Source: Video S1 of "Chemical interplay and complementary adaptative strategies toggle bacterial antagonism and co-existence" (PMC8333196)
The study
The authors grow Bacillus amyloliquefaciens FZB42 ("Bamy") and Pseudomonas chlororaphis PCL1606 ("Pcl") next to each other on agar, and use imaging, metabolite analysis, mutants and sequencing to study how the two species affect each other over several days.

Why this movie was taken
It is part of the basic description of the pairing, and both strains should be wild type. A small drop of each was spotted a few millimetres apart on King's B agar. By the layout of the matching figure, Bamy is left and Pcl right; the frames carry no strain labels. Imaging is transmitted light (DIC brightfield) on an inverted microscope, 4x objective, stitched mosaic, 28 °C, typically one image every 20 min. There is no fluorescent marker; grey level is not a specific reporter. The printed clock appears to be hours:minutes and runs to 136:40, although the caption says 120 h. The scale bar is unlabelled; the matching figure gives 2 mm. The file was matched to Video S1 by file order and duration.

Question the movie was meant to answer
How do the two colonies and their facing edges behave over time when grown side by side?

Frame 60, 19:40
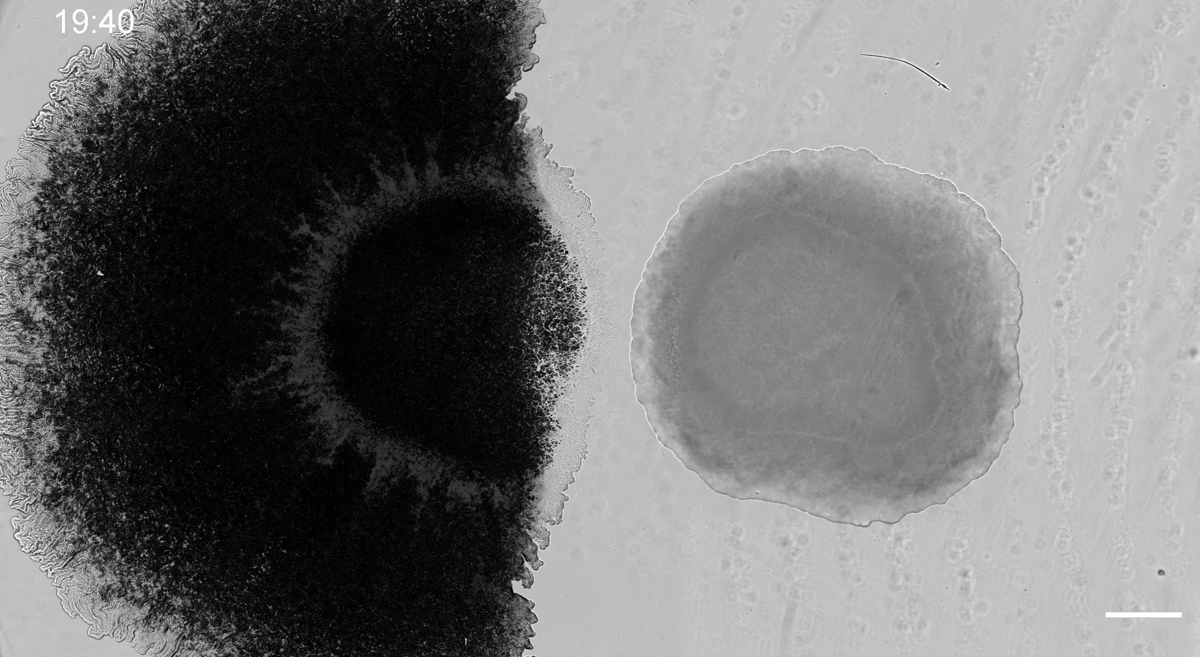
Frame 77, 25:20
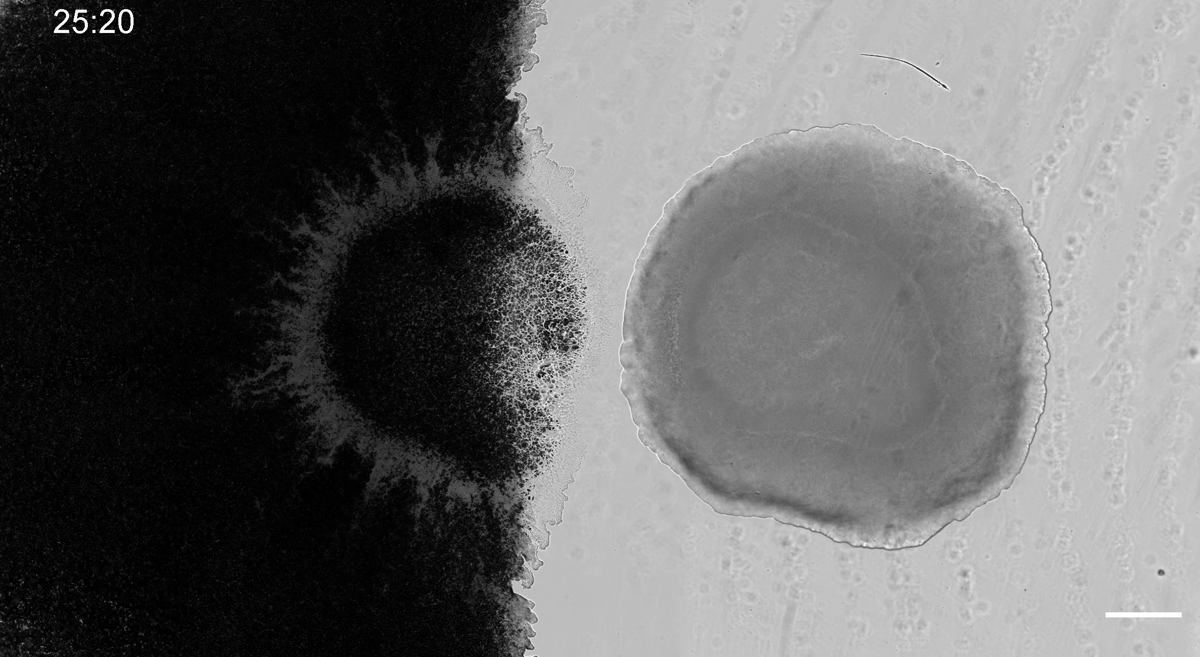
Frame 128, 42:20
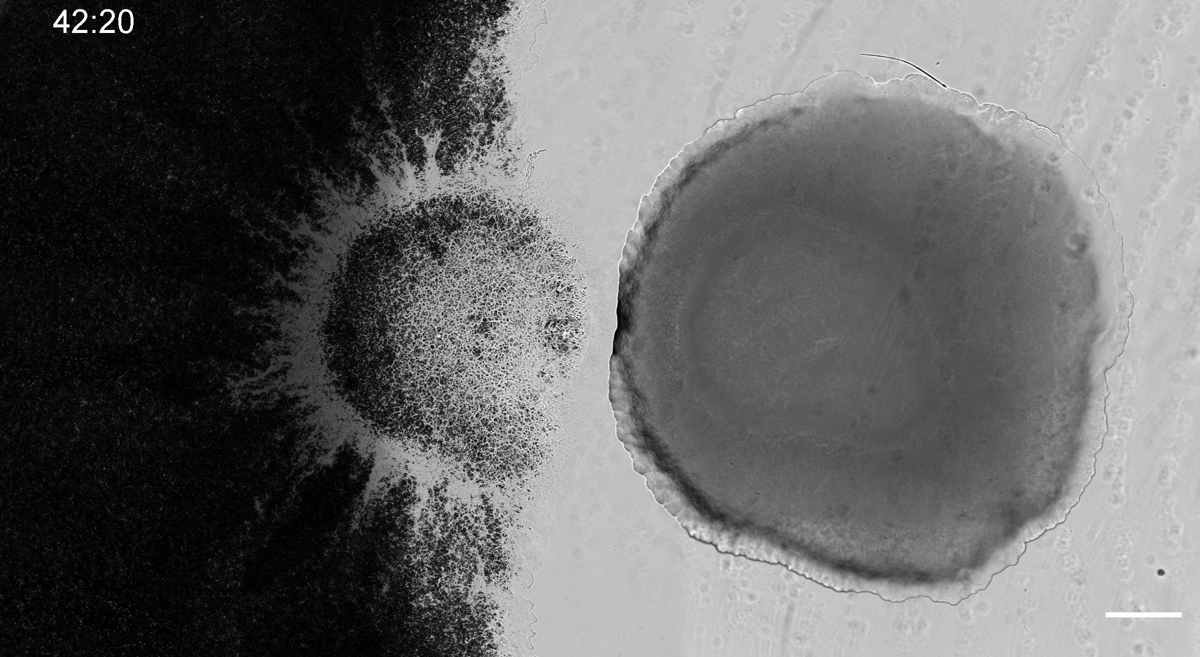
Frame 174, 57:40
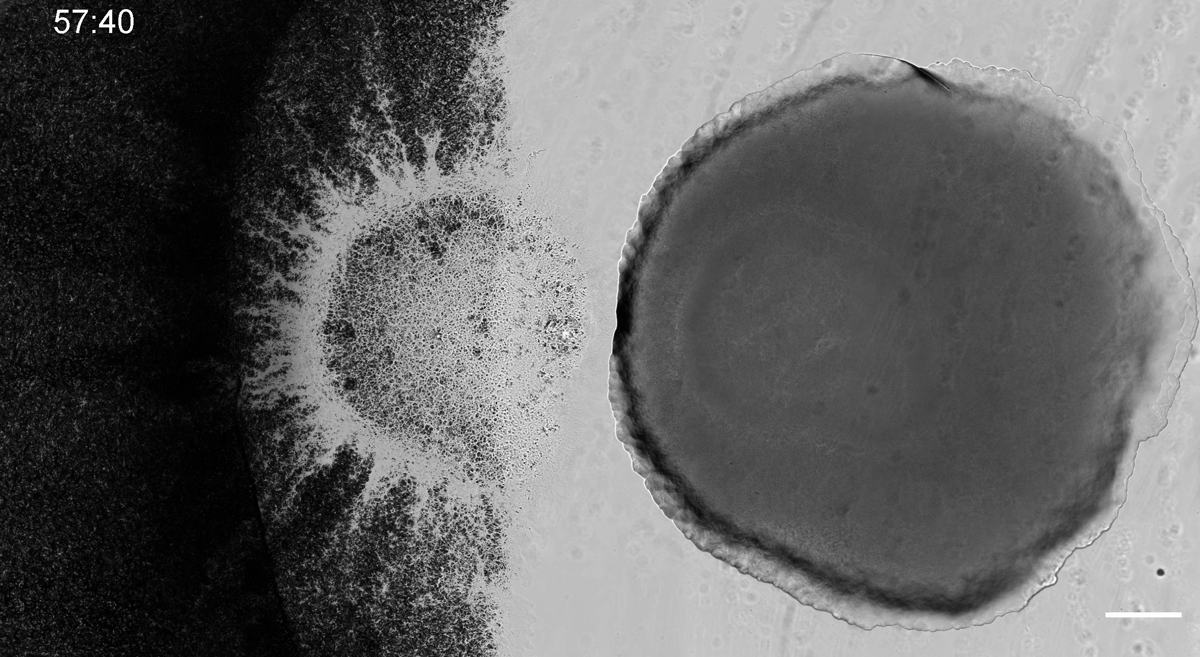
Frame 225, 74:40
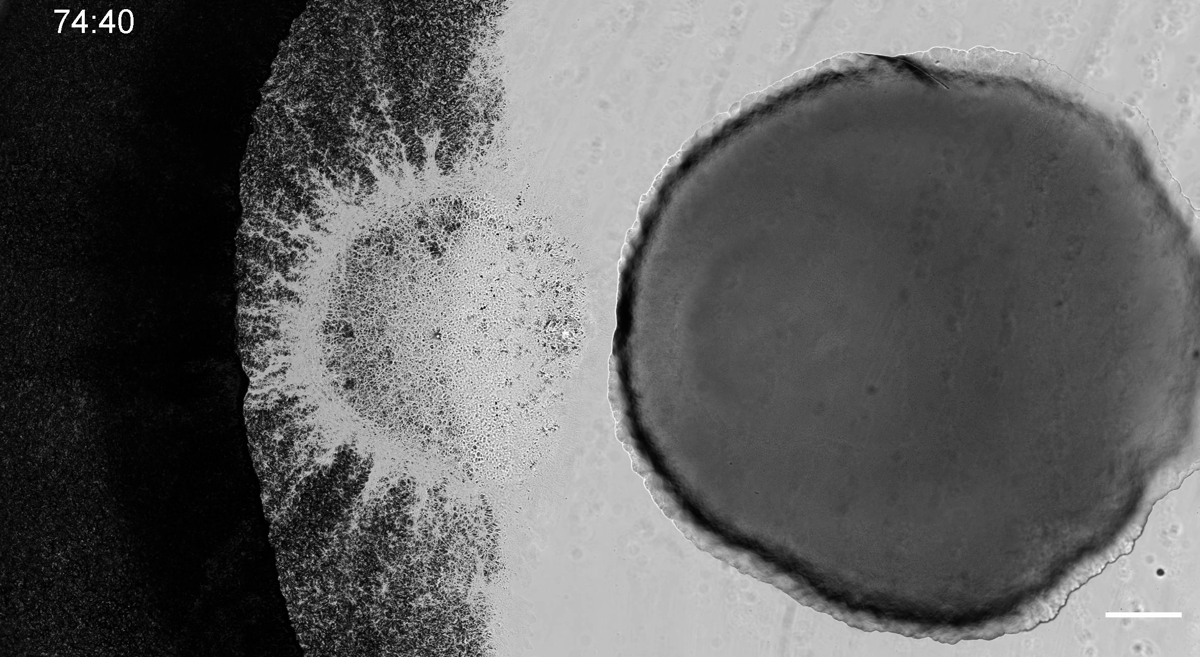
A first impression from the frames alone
The two clearing fronts travel by different rules: near-constant speed, then abrupt stop, versus steady slowing. Adding up the distances in my notes, the first front covers about 1 mm by 19:40, 2 mm by 25:20, 5 mm by 42:20 and 8 to 9 mm by 57:40. That is close to 0.2 mm/h throughout, and it then stops at the arc. The second front starts at about 40 h and covers about 2, 3.3, 4.1, 4.9 and 5.6 mm by 57:40, 74:40, 91:40, 108:40 and 125:40. Distance squared therefore rises roughly linearly with time. A threshold of a freely diffusing compound from a fixed source should slow down, so the second front fits diffusion. Its slope, roughly 0.35 mm2/h, is low for a free small molecule in agar, so a large molecule such as an enzyme, or a compound that is bound or consumed on the way, is possible. The first front's constant speed suggests a growing source, an age-set loss of protection, or a self-propagating process such as lysis releasing autolysins or induced prophage. These causes are inference.

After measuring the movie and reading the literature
Two clearing waves cross a dying bacterial colony
In one film, a Bacillus colony beside its rival is cleared by a wave that moves at a nearly constant speed and stops at an arc, and then by a fainter wave that moves fast for about 18 hours, slows to about a third of that speed near 60 hours, and is still creeping when the film ends.

The tests that would settle cause (supernatant, size separation, phage and protease assays, a replicate wild-type film) could not be run. What follows is kinematics from one wild-type movie, with four other pairings for comparison.

When Bacillus (Bamy) grows beside Pseudomonas (Pcl), its colony turns transparent from the facing side outward. Kymographs confirm two fronts, but only half of the first reader's claim about their laws.

The first front advances almost steadily from 12 h to about 62 h and halts at an arc. A line fits to 0.6-1.1 h, a diffusive law to 1.9-3.9 h. It is not strictly constant: one band shows slowing, and the 80% grey level speeds up.

The second front starts at about 40 h. It moves at roughly 5 px/h, then at 1.6-1.7 px/h from about 59-60 h to the end. A broken line fits better than a square root in 12 of 12 overlapping bands, by 1.3-2.4 times, and the bend falls at 58-61 h in 9 of 12. Against this, a free power law returns 0.46-0.49, close to the proposed one half, and the bend may be rounded. Pcl's right edge shows no matching slowdown, so the clock is an unlikely cause. The reader's scale is wrong: the bar is about 0.9 mm, not 2 mm, so the slope of 0.35 mm2/h and the argument from it about molecular size should be dropped.

A clearing front appears in 3 of 4 other interaction movies and is absent in the one with Pcl lacking GacS. Near-constant speed is clean in only 1 of 4, with bacillaene-less Bamy; with FusA-mutant Pcl the speed changes with position. A GacS-dependent secreted signal with a sustained source is the simplest reading, but inferred. A slow-diffusion model nearly reproduces the motion and a line still fits better, so a self-propagating wave is neither needed nor excluded. The sharp second front was seen in 0 of 4 others, whose length or resolution limits the test.

The paper already describes two waves of death and plots two Bamy leading edges to 60 h, in line with my corrected speeds. What remains is the second front's slowing near 60 h and its creep, about 19 um/h, for 75 h more. Whether that is digestion or only wetting or refraction, transmitted light cannot tell. Nearest opened outside paper: PMC5180123, which models an inhibition zone but, in the passages read, no such clearing wave.

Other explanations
1. Front 2 is diffusion from a fixed source (first reader), ~20%. For: exponent 0.46-0.49. Against: residuals 1.3-2.9 times those of a broken line, with a bend. A changing source or consumption is not excluded.
2. Front 1 is a self-propagating lysis, autolysin or prophage wave, ~15%. For: near-constant speed, better fit by a line than by my diffusion model. Against: absent beside gacS-mutant Pcl, broadens, stops. No phage or lysis test exists.
3. Front 1 speed set by local Bamy thickness or age, ~15%. For: in FusA the speed changes with position (0.46, 1.36, 0.84 px per kept frame). Against: main movie 6.3 versus 5.7 px/h across the border.
4. Front 2 is a liquid film, drying or index change, ~30%. For: sharp line, low contrast. Brightfield cannot separate it from digestion.
5. Imaging or clock artefact, <5%.

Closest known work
PMC8333196 (source, opened in part): same pair, both waves, rates to 60 h. Left as new: the slow motion of the second front from 60 to 135 h and the bend near 60 h, in one movie.
PMC5180123 (opened, passages): Pseudomonas inhibitor stops a B. cereus colony, with reaction-diffusion model; in those passages no wave clearing an established colony.
PMC6478825 (abstract only): PCL1606 with B. subtilis; matrix and T6SS at contact.
PMC12919227 (abstract only): theory of constant-speed and square-root fronts in expanding populations.
PMC10250642 (abstract only): prophage-mediated autolysis in P. aeruginosa colony biofilms.

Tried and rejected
Square-root (fixed and free source), power-law and straight-line fits to front 2: all worse than a broken line, though the power law returned an exponent near one half. Clock change as cause of the bend: rejected with Pcl's right edge. Stitching seam at x~476: not found. Source location from isochrone curvature: unstable, sign changes for front 2. Sharp second front elsewhere: none, by a texture kymograph that shows it in the main movie. First timing in delta-bae was confounded near the colony edge and redone. Diffusion models with fast D or density-scaled release: poor.

